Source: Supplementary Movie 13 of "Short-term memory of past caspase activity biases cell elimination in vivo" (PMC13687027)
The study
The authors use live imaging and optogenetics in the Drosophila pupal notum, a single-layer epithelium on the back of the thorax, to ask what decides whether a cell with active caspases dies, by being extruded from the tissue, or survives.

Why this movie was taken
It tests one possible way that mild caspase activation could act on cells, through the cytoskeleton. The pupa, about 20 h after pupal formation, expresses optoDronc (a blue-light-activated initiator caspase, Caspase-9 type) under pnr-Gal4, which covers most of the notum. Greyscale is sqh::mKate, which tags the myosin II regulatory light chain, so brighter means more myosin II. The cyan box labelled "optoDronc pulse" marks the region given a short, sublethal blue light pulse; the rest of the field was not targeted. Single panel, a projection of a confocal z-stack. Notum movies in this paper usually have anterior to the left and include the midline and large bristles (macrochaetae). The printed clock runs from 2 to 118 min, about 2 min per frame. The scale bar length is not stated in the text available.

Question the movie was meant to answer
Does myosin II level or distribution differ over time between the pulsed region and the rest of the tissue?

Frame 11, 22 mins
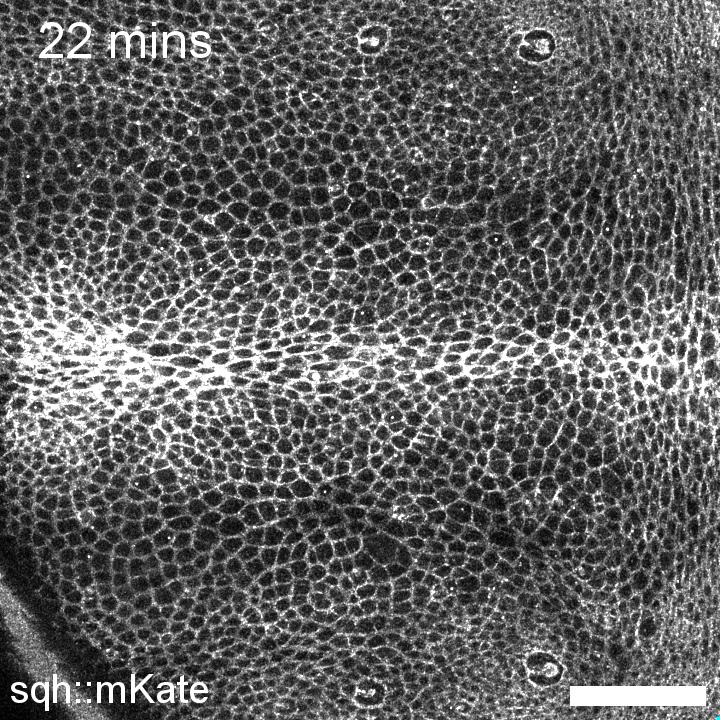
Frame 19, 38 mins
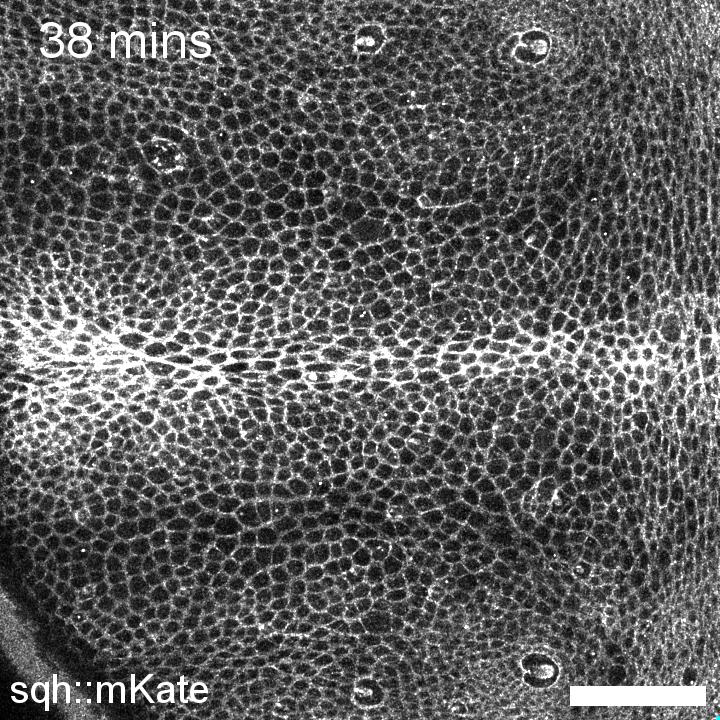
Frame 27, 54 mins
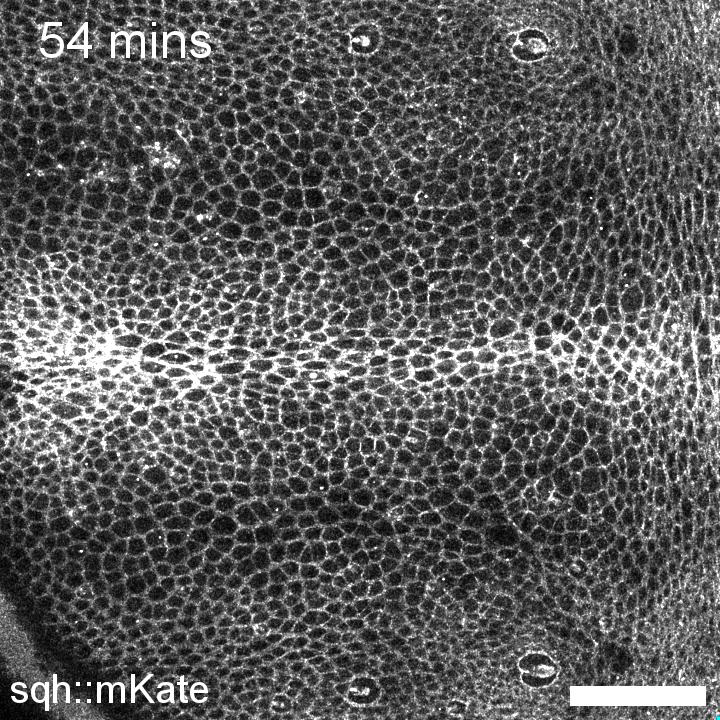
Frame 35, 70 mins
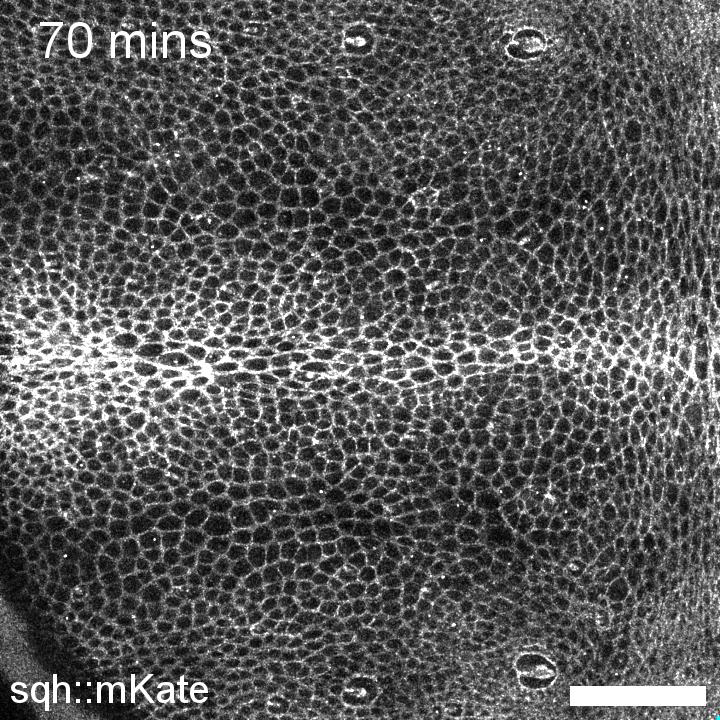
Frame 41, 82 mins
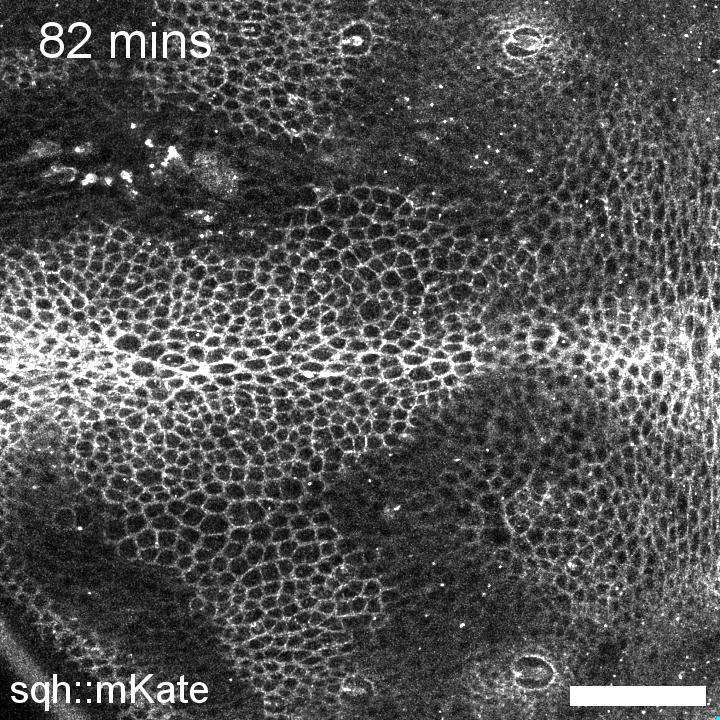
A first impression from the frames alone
A multi-cell-wide myosin II ring forms, holds, then closes to a knot and leaves a rosette. Seen: a rounded profile more than two ordinary cells wide is ringed by continuous myosin II by 34-40 min. It encloses bright specks, holds its size to about 42-44 min, shrinks quickly at 48-50 min, is closed by 54 min, and neighbours then meet at one spot. Established: single-cell extrusion in this tissue uses a smaller ring that forms late, and clustered caspase activation can cause abnormal group elimination. Inference: several adjacent cells may have been lost together and the gap sealed by a shared purse string. No comparable ring is visible on the other flank. Nothing here reports caspase activity, so a link to the pulse is only a possibility.

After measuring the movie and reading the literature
One myosin ring closes where several cells vanished
At one spot in one fly pupa, just beside a patch of skin given a mild death-inducing light pulse, about six to ten neighbouring cell outlines disappear one after another and a single myosin ring then closes over the place in about ten minutes.

What could not be tested comes first. No caspase reporter, membrane marker, z-stack or light-only control exists for this movie, the tracker was not validated, and this is one event in one pupa. Cell death, an open gap and a role for the light pulse are therefore inferences.

What is seen is clear. At 4-10 min the site is a patch of apical outlines smaller than the field median. From about 12 min they shrink in turn and bright specks appear. By 32-34 min one rim encloses the specks. It peaks near 1020 px, about five ordinary cells, at 40 min and shrinks to 184 px at 52 min, while its myosin rises from 1.3 to 1.7 times the local bright-junction level. The early rim is incomplete: 75-79% of its angles exceed junction level until 40 min, 88-97% at 42-50 min. Neighbours then meet at one point, and bright bodies lie beneath.

Of 12 cells within 25 px at frame 2, 10 tracks end before frame 32. Tracks are uncurated, and 13% of 1535 cells are lost field-wide, so I claim 6-10 cells. Loss is staggered over about 20 min; only closure is shared. So 'lost together' is partly right. A projection artefact is a fair worry, since the projection drops out here at frame 23 and later, but the ring is in register with its neighbours, which rearrange around it.

Cause is open. The site is outside the printed box, in a domain the paper calls death-prone, and small outlines are there from the start. Track loss is 20% in the box and 22% anterior to it, against 10% elsewhere, but part of the box figure looks like tracking failure. Close triplets die in an unpulsed control too. I put the link to the pulse at about even.

Among five other movies, one, Movie 14, opens a cavity on its pulsed side at 30 min; it does not close. The closing ring repeats in none, and none has a myosin marker. The E-cadherin movies were sampled, not searched.

The source uses this movie to say MyoII did not clearly change. Supplementary Fig. 5E samples 30, 70 and 110 min and so misses the closure. It cites earlier work for tissue rupture after simultaneous elimination, which I could not open. The nearest paper I opened shows a supracellular ring around single extruding cells here. What remains new is the multi-cell size and the timing of one closure: a larger case of a known kind.

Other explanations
Rivals about what the ring is:
1. One large or dividing rounded cell: under 5%. Against: many small outlines at frames 2-5, no daughters seen, a rosette remains.
2. A sub-epithelial cell showing through the local projection: about 8%. For: the projection fails here at frame 23 and from frame 36, and large round speckled cells lie below. Against: at frames 16-22 the ring is in register with sharp junctions, neighbours rearrange around it, and outlines vanish before it appears.
3. Separate single-cell extrusions with no shared gap: about 10%. For: losses are staggered, a tiny single ring is seen at frame 11, and the early rim is incomplete. Against: one rim around about 5 cell areas at frames 17-22.
Rivals about the cause:
4. Natural clustered anterior death, unrelated to light: about 45%. For: outside the box, death-prone domain, small outlines at the start. Against: timing, and no ring at the matching place on the other flank in the six frames viewed.
5. Mounting damage or light injury without optoDronc: about 5%. Against: outlines shrink gradually first. Untested.

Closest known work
Nearest opened (passages): PMC9233712, Villars et al. 2022. Same tissue; a supracellular actomyosin ring forms late around single extruding cells. What is left as new: a ring around a site of several lost cells, about 5 cell areas, and its closure times, in one event.
PMC10108703 (passages): embryos; clustered apoptosis sensitises EGFR mutants to epithelial collapse, and myosin cables surround laser-killed areas. Different tissue and background.
PMC13687027, the source paper (passages): cites tissue rupture after simultaneous elimination.
Not opened: PMC8221813, Valon et al. 2021, id from a reference list. From memory, a lead only, it describes sealing defects after clustered optoDronc extrusion in this tissue, and it may already cover most of this finding.
Opening of abstract only: PMC11472926, clustered apoptosis of larval epidermal cells; PMC12341579, myosin in multicellular wound rings.

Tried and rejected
Dark-area measure in Movie 14: it came out unhelpful. Before the cavity opens, the unpulsed side has larger dark patches (up to 728 px, projection seams) than the pulsed side (up to 305 px); only from 66 min is the pulsed side clearly higher (305-1483 px against at most 73). I rely on the images. 'Mirror' region in a check (11% of 143 cells lost): placed wrongly, covers only part of the true mirror, so not used as a matched control. A dense group of lost tracks at the posterior of the box (x 400-500) lies in a blurred region with no such ring in 12 frames viewed. The Valon paper was not found by search. All 40 calls were used, so missing tests could not be added.

